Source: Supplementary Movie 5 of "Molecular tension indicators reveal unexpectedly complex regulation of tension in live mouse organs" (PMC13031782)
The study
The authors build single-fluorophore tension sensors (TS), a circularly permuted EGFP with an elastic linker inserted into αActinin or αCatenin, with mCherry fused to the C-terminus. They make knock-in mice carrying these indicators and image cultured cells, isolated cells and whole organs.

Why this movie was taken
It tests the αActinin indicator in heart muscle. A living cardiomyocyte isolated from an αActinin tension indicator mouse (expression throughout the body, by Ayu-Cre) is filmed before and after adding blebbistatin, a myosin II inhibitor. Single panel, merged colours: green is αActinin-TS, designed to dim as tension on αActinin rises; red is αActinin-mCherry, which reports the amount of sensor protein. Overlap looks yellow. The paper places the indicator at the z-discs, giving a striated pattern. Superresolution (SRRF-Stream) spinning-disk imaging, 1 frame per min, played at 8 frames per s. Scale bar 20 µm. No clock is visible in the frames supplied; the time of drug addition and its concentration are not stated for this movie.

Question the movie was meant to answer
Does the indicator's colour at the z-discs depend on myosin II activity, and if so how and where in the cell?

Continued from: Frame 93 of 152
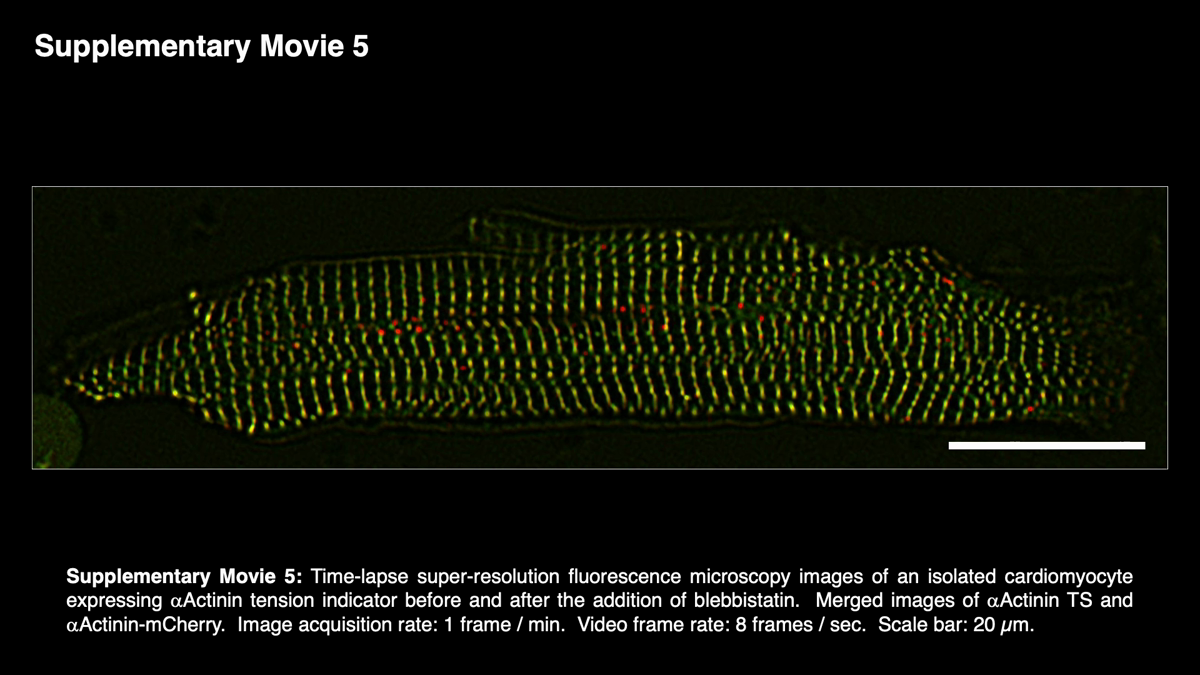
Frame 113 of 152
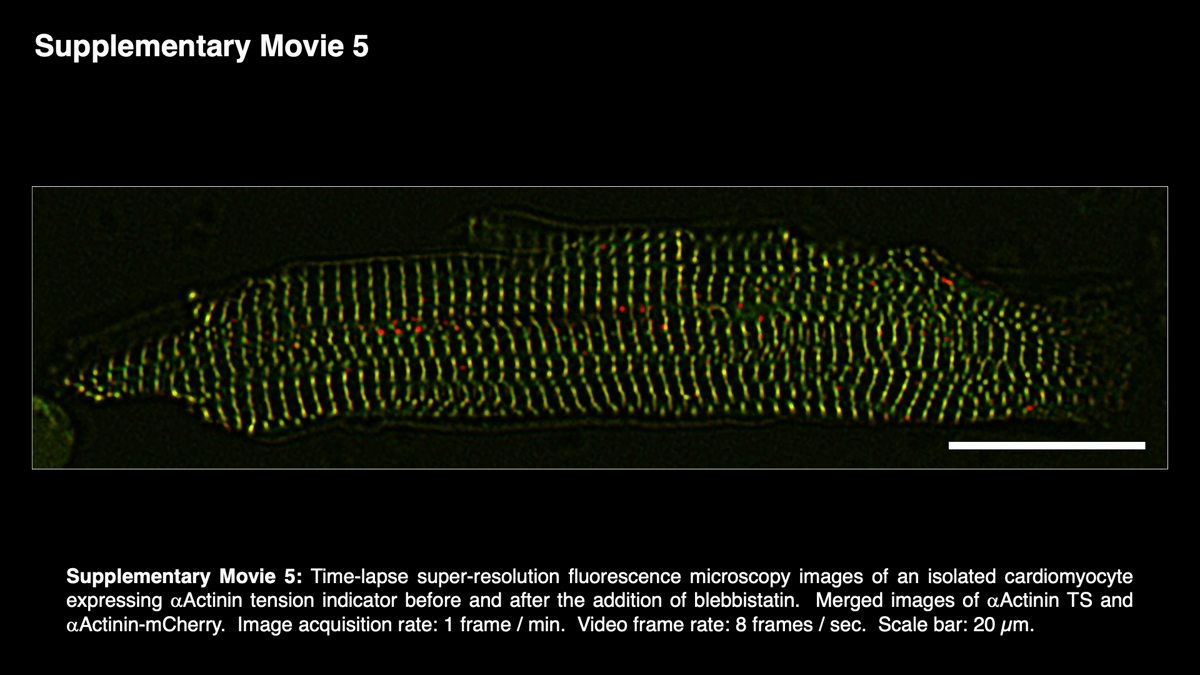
ΑActinin shifts a little further toward TS over these five minutes, now mainly in the tapered end, where the ratio rises by about 9%, while the frayed end does not gain. Averaged over the cell, the ratio rises by about 3%, with TS up and mCherry almost unchanged, and roughly 70% of z-disc segments take part. The half that responded least at first has thus caught up. A gradual shift at fixed length is what αActinin would show if resting myosin tone fell at different rates along the cell while titin and the lattice kept the sarcomeres in place, though a slow tilt of the cell through the focal plane could also reverse the order of the two ends.

The sarcomeres hold their length, and z-disc bends and splits persist, so the myofibrils show no visible mechanical relaxation. The mCherry-only puncta change unevenly: one of the pair nearer the frayed end dims while its partner and much of the cluster toward the tapered end stay distinct, which again fits local focus or small organelle movements better than bleaching.

The rounded body backs away from the tapered tip by about a micrometre, and the z-discs there do not follow, which supports the view that the two are not mechanically coupled.

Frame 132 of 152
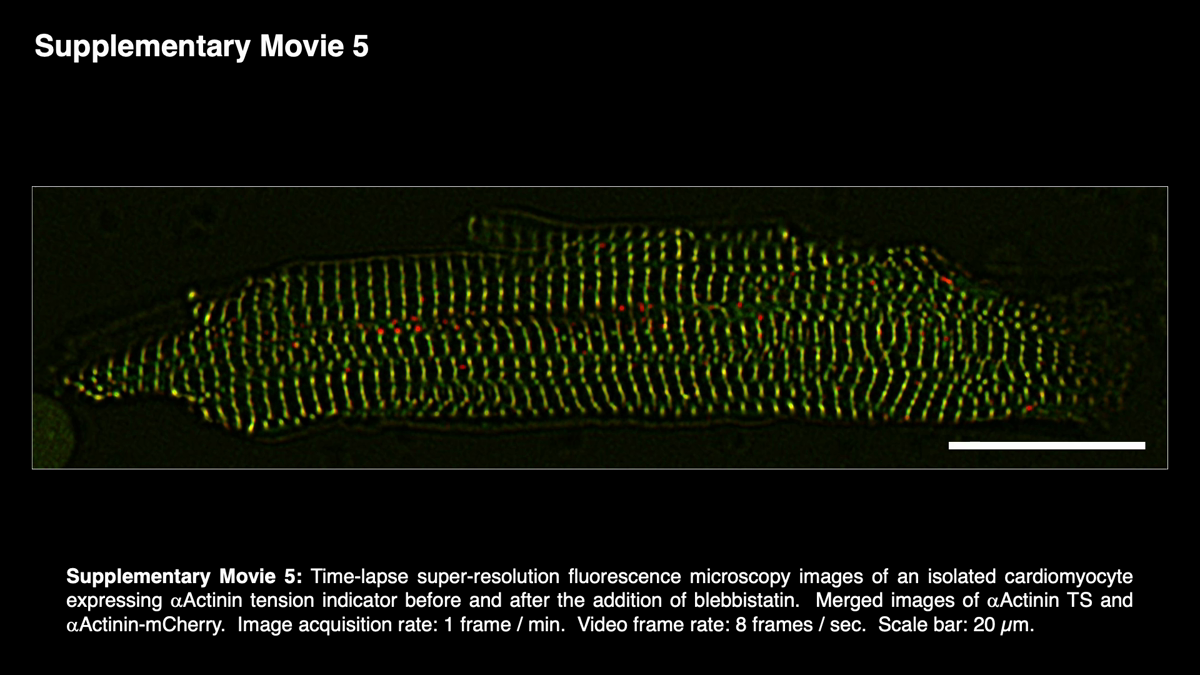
ΑActinin stays at its TS-weighted level over these five minutes: the TS-to-mCherry ratio at the z-discs changes by only 1 to 2%, and the two ends of the cell keep the near-equal values they reached by frame 113. The z-discs have probably reached a new steady state, with myosin tone reduced as far as the drug can take it and the remaining load carried by titin and the lattice. The response also does not reverse, as expected while the drug remains. In the last minute TS and mCherry dim together by 2 to 3%, too little and too equally to mean a change in load.

The sarcomeres remain at fixed length, with z-disc spacing and bends preserved from the tapered tip to the frayed end. The mCherry-only puncta persist, and several that had dimmed recover partly. Their earlier fading was therefore not a steady loss, which supports focus over bleaching.

In the rounded body, a brighter inner patch shifts from its upper edge downward and then disappears, probably because the body rolls in place. The neighbouring z-discs do not respond.

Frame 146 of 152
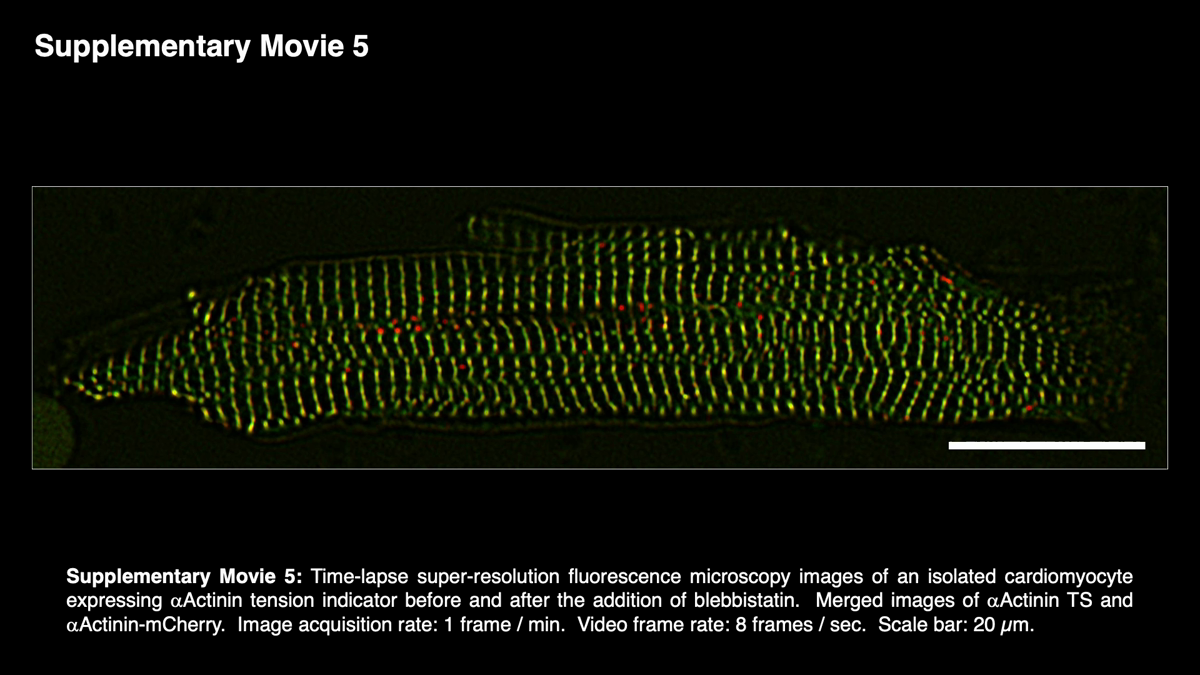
ΑActinin ends the recording at its most TS-weighted level. Only one new image falls in this stretch, taken about a minute after the one at frame 132, and it is then held to the end, so there is no late trend to read. In that image TS rises by about 1% with mCherry flat. The ratio at the z-discs now stands about 16 to 23% above its level just before the shift at frame 25, and about 30% above its low right after that shift.

The sarcomeres keep their length and register, and the bent and split z-discs near the frayed end hold their shape. The lattice therefore stays intact, with no contracture or visible slackening. αActinin has probably lost part of its myosin load while titin and the lattice hold sarcomere length, because TS rose on nearly every z-disc while mCherry stayed within a few per cent. The cell still lacks a matched vehicle control, and these are display values, so the size of the unloading cannot be read as force. The mCherry-only puncta persist in place, again arguing against steady mCherry loss.

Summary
In this heart muscle cell, αActinin crosslinks actin filaments at the z-discs, where myosin pull and titin's passive tension can both load it. TS should brighten relative to mCherry when that load falls. One image was taken per minute and each is held for about four movie frames, so the movie covers about 32 minutes; the first and last images are held longer. Sarcomeres kept a spacing near 1.6 µm throughout, and z-disc bends and splits persisted at both ends. From frames 1 to 24 the TS-to-mCherry ratio at the z-discs was steady to within about 2%. At frame 25 it dropped by about a tenth while the cell shifted and the focus changed, probably when the drug was added. It then climbed slowly, first toward the frayed end, jumped by about 10% at frame 55 and another 4 to 5% at frame 59, and levelled off. A slower rise followed to about frame 113, led by the tapered end, and then a near plateau to the end. mCherry at the z-discs stayed within several per cent over the same time. A rounded, unstriated body arrived from frame 71 without visibly affecting the cell. The cell drifted by about 0.7 µm in all, with no contracture or visible relaxation.

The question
Yes, the movie supports a myosin-dependent signal at the z-discs, with limits. From the first image after the shift at frame 25 to the last, TS relative to mCherry rose by about a third, and by about 16 to 23% compared with the images just before it; nearly 99% of z-disc segments rose. The change is cell-wide, on every myofibril, and not confined to one site, with the frayed end leading early and the tapered end catching up late. It comes from brighter TS with little change in mCherry, so bleaching is not the main cause, and the cell outline and cell-free area do not follow the step at frame 55. Part of the slow rise just after frame 25 may be recovery of focus, and a step as sudden as frame 55 could include an acquisition change specific to TS. The drug time is inferred, and this movie has no vehicle control. The group's protocol reports that the same medium exchange without blebbistatin left the ratio unchanged, and that cells sit in BDM throughout, so any response is relaxation beyond an already inhibited state (PMC13652716).

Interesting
First, TS rose by about a third while sarcomere length did not change. Resting myosin tone may load αActinin without setting cell length, which titin and attachment may set instead. I am confident of both measurements but not of the cause. Measure sarcomere length and ratio together, with and without stretch and without BDM, plus another myosin inhibitor.

Second, mCherry-only puncta lie in rows between myofibrils, and several toward the tapered end become conspicuous at frame 25, when the focal plane changes. They may be lysosomes degrading the sensor, where mCherry outlasts EGFP. The puncta are clear, but their identity is a moderate-confidence guess. Co-stain for LAMP1 and neutralise lysosomal pH.

Third, TS-weighted specks appear between z-discs, more clearly from frame 55, together with the jump on the z-discs. They could be αActinin outside the lattice bearing little load, cell autofluorescence, blebbistatin fluorescence, or reconstruction artefacts. My confidence is low. Image wild-type cells with the drug, use non-fluorescent para-aminoblebbistatin, and compare with raw images and a tension-insensitive sensor.

